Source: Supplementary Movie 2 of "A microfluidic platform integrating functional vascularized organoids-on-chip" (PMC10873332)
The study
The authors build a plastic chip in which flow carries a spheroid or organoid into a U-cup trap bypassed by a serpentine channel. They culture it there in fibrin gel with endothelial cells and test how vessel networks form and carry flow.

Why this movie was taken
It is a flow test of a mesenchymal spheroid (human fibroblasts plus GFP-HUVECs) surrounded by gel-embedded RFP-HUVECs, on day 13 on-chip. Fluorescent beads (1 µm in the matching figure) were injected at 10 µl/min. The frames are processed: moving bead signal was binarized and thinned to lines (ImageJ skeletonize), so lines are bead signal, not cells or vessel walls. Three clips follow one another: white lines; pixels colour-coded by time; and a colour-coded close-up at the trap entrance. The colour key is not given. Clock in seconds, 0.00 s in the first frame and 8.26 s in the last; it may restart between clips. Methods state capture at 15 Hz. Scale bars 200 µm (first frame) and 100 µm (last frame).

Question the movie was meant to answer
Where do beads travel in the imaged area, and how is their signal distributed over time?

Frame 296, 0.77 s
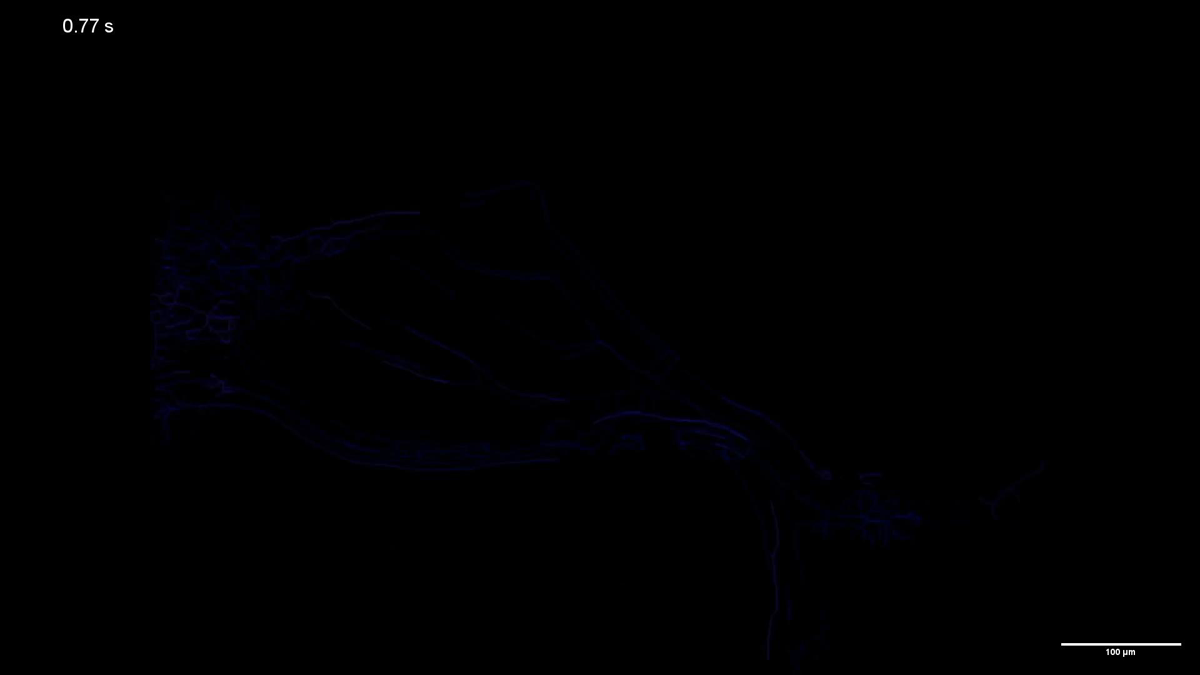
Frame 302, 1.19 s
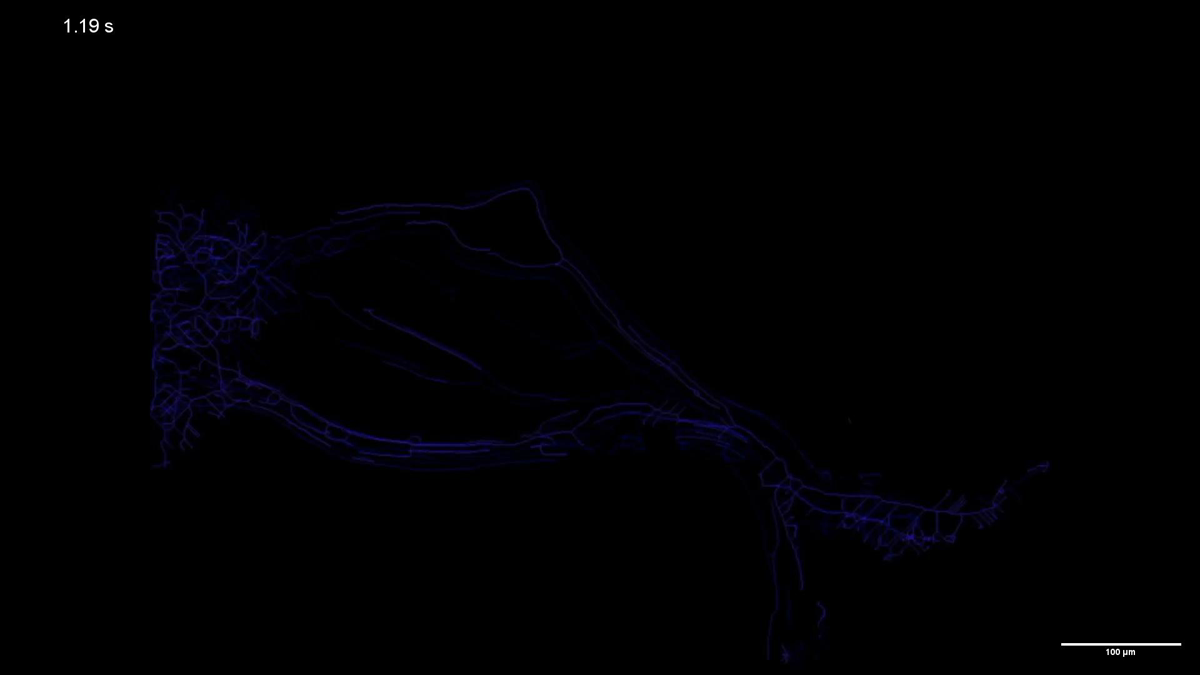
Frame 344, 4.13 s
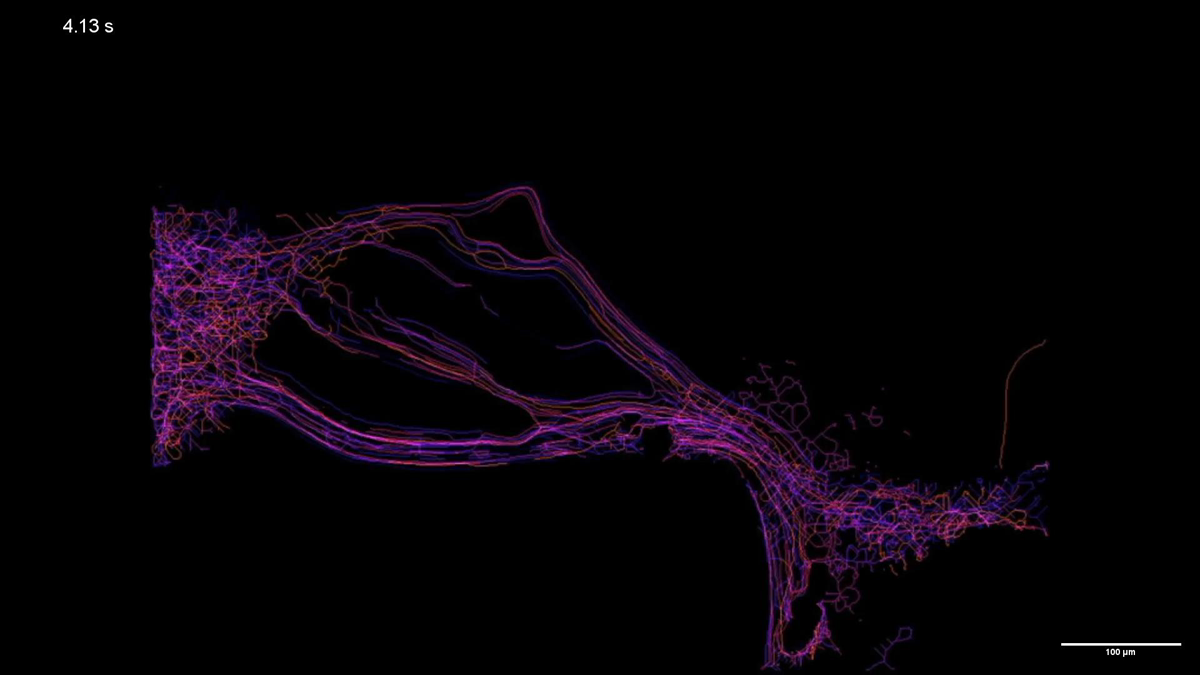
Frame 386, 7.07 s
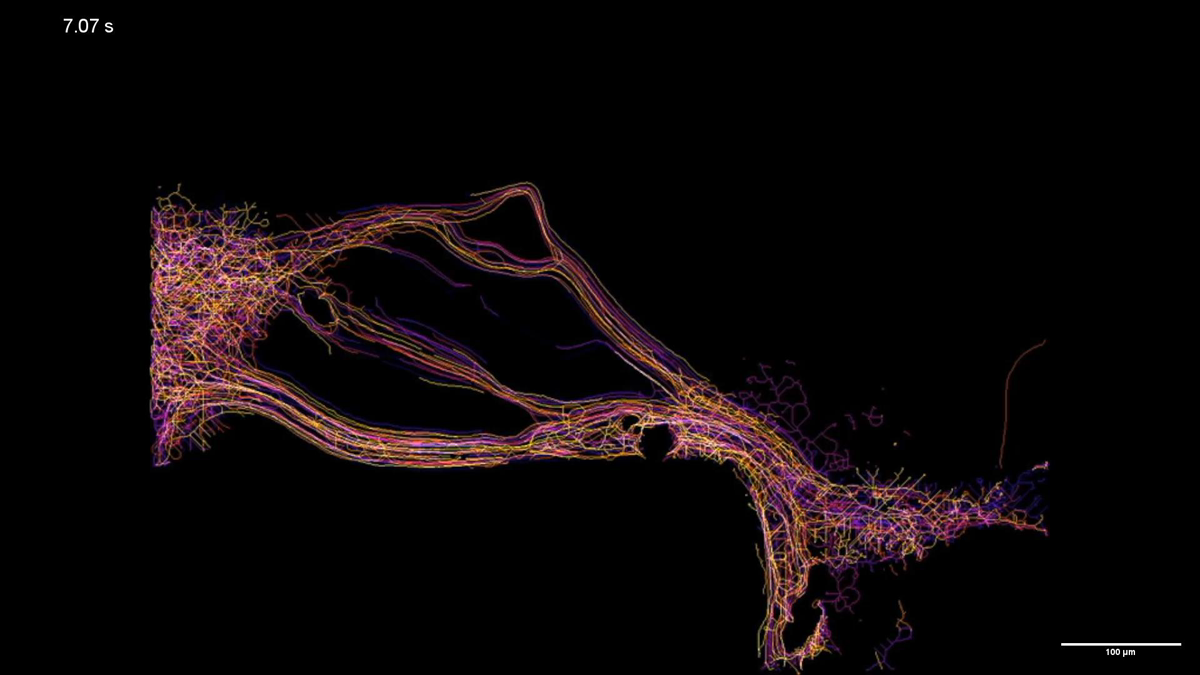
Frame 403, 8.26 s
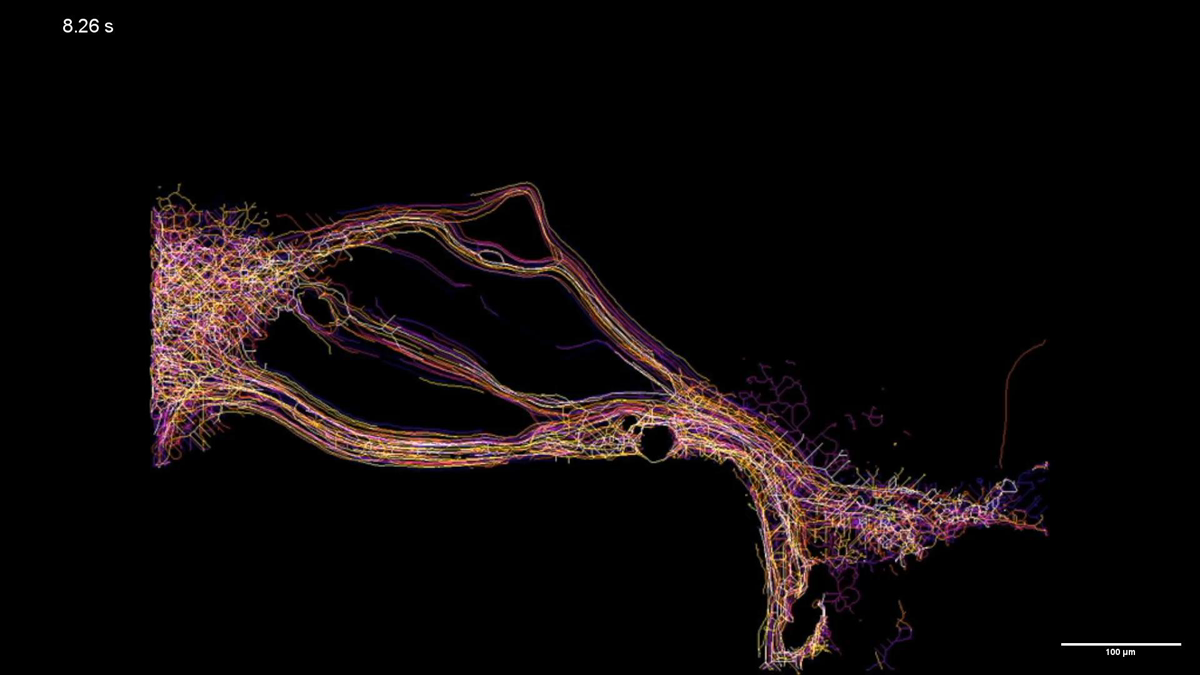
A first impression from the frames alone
Beads skirt a sharp, rounded space in the main route, closed by a single late arc. Frames: from about 2.6 s tracks stop at or bend around a dark round space about 25-30 µm across. It stays in place while neighbouring tracks thicken, and its open side gains one arc only at about 7.5 s. Inference: a cell clump, unresorbed tissue pillar or lodged aggregate may protrude into the lumen and divide flow. In real vessels, intraluminal pillars are associated with splitting angiogenesis, but nothing here shows a pillar forming. Against a lasting object, the notes report wide-clip tracks across the matching spot, so it may have arrived between recordings. A stationary bright object removed by motion extraction, with its outline thinned into the arc, is a serious alternative.

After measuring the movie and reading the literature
Round bead-free spot beside a main vessel junction
In one recording of beads flowing through a lab-grown vessel network, no bead line enters a round spot about 30 micrometres wide where two routes merge; whether tissue or image masking keeps it empty is not settled, and the arc that seems to close it is a by-product of image processing.

The test that would settle what this is could not be run: raw close-up frames of the spot, and any image of the wall or cells there, were not in the material opened. What follows concerns one space in one recording.

Where the lower bead route joins the common trunk before the trap, the close-up contains a round empty space about 30 µm wide. It is real. Of 28 updates that add lines around it, none enters it, whereas all 120 control discs with similar surrounding tracks are entered, at least seven times each. Similar-sized holes do exist at the trap mouth.

The arc that 'closes' it does not mean what it seems. It arrives at frame 392, the largest whole-image change of the clip's 122 steps, with large polygons across the bundle. It is best read as an outline around a hole in a flooded mask. 'Skirting' is only half shown: lines curve over the top, but on the left many point straight at the space. In 11 updates with lines on both sides they join round it once, in that same frame 392.

Does it recur? I registered the close-up onto the raw Movie 1. At the matching place moving signal falls to 6-7 grey levels, against 17-29 at most nearby positions, while steady fluorescence is not lower than around it. This supports a little-perfused feature, but weakly. In all, 7.8% of trunk positions are as low, the dip is a flat notch rather than a circle, some beads pass, and the wide skeleton draws lines there.

Two explanations remain close. A tissue bump, clump or crotch at the wall is my best reading (about 45%). A saturated body blanked by subtraction in the close-up is nearly as likely (about 38%): it would explain the crisp circle and the unjoined lines, and one such body in Movie 1 does suppress bead signal, but none sits at this place in Movie 1 (maximum 44 of 255). A flow-dividing pillar is unlikely: no flow beneath it is shown, and zebrafish pillars average 1.7 µm.

The paper prints the hole in Fig. 2g without comment. Tracer-free islands at vessel junctions are known from the chick membrane, so at most this is one new unidentified case of a known kind. The firmer lesson is technical: in these skeletonised movies closed arcs can come from the mask, and the Movie 1 and Movie 2 scale bars disagree by about 14%.

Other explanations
1) Stationary saturated body (bead clump or bright cell) blanked by subtraction in the close-up, about 38%. For: sharp round outline in a widefield movie; lines on both sides do not join round it in 10 of 11 updates; left-hand lines point at it; blanking occurs in this dataset: one saturated blob in Movie 1 (x=450, y=123) has subtracted signal 15 against 42 and 33 along its strand. Against: at the registered place Movie 1 shows no such body (median 18.8, maximum 44 of 255), so it must have lodged there between recordings or saturate only in the close-up; the partial dip in Movie 1 would then be coincidence. Not excluded. 2) Depth or focus gap between vessels, about 10%. For: lower link dim in Movie 1. Against: crisp rim in the close-up. 3) True intraluminal pillar dividing flow, about 5%. For: sits at a confluence; upper lines curve over it. Against: no flow shown below; about 17 times the 1.7 µm mean pillar width in a check. 4) Chance gap, about 2%: 0 of 120 controls are empty.

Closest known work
Nearest: PMC2911408 (opened): chick membrane pillars defined as intravascular areas with no plasma marker or particle tracer throughout a time series; 83% within one vessel diameter of a bifurcation. Same: persistent tracer-free area at a junction. Different: living embryo, plasma marker, flow modelling. Left as new: one unidentified spot in a chip-grown human network, with no lumen marker. PMC10706262 (opened): zebrafish pillars average 1.7 µm; gaps over 4 µm are classed as intercapillary meshes formed mainly by sprouting, so 30 µm would be in that size class. PMC11767722 (opened): perfused HUVEC lumen remodelling on chip; no comparable object in the passages read. PMC8175082 (abstract only): pillars obstruct flow in a zebrafish ccm2 lesion. PMC10873332 (source): pictures the hole without comment.

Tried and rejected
Frame-392 arc as one bead's path: rejected (largest of 122 steps; polygons across the bundle). Chance gap: 0 of 120 controls empty. Saturated body at the same place in Movie 1: not found; the measure does find one at x=450, y=123. My first draft said 28 updates 'touch the rim'; the correct figures are 28 within 32 px and 16 within 22 px. It also put the tissue reading at 55% and masking at 30%; narrowed after the 10-of-11 and 7.8% results. A first global registration placed the void 4-5 px away; replaced by a local fit. Scale: the 200 µm bar is 73 px in Movie 2 and 83 px in Movie 1 with both fields spanning x 149-1050, so the bars disagree by about 14%; the void is about 26-32 µm either way from the Movie 1 bar or the close-up bar, and would be about 37 µm from the Movie 2 wide bar. Two smaller empty spots (near 633,413 and 319,309) were noted and not pursued. A check failed on an import.

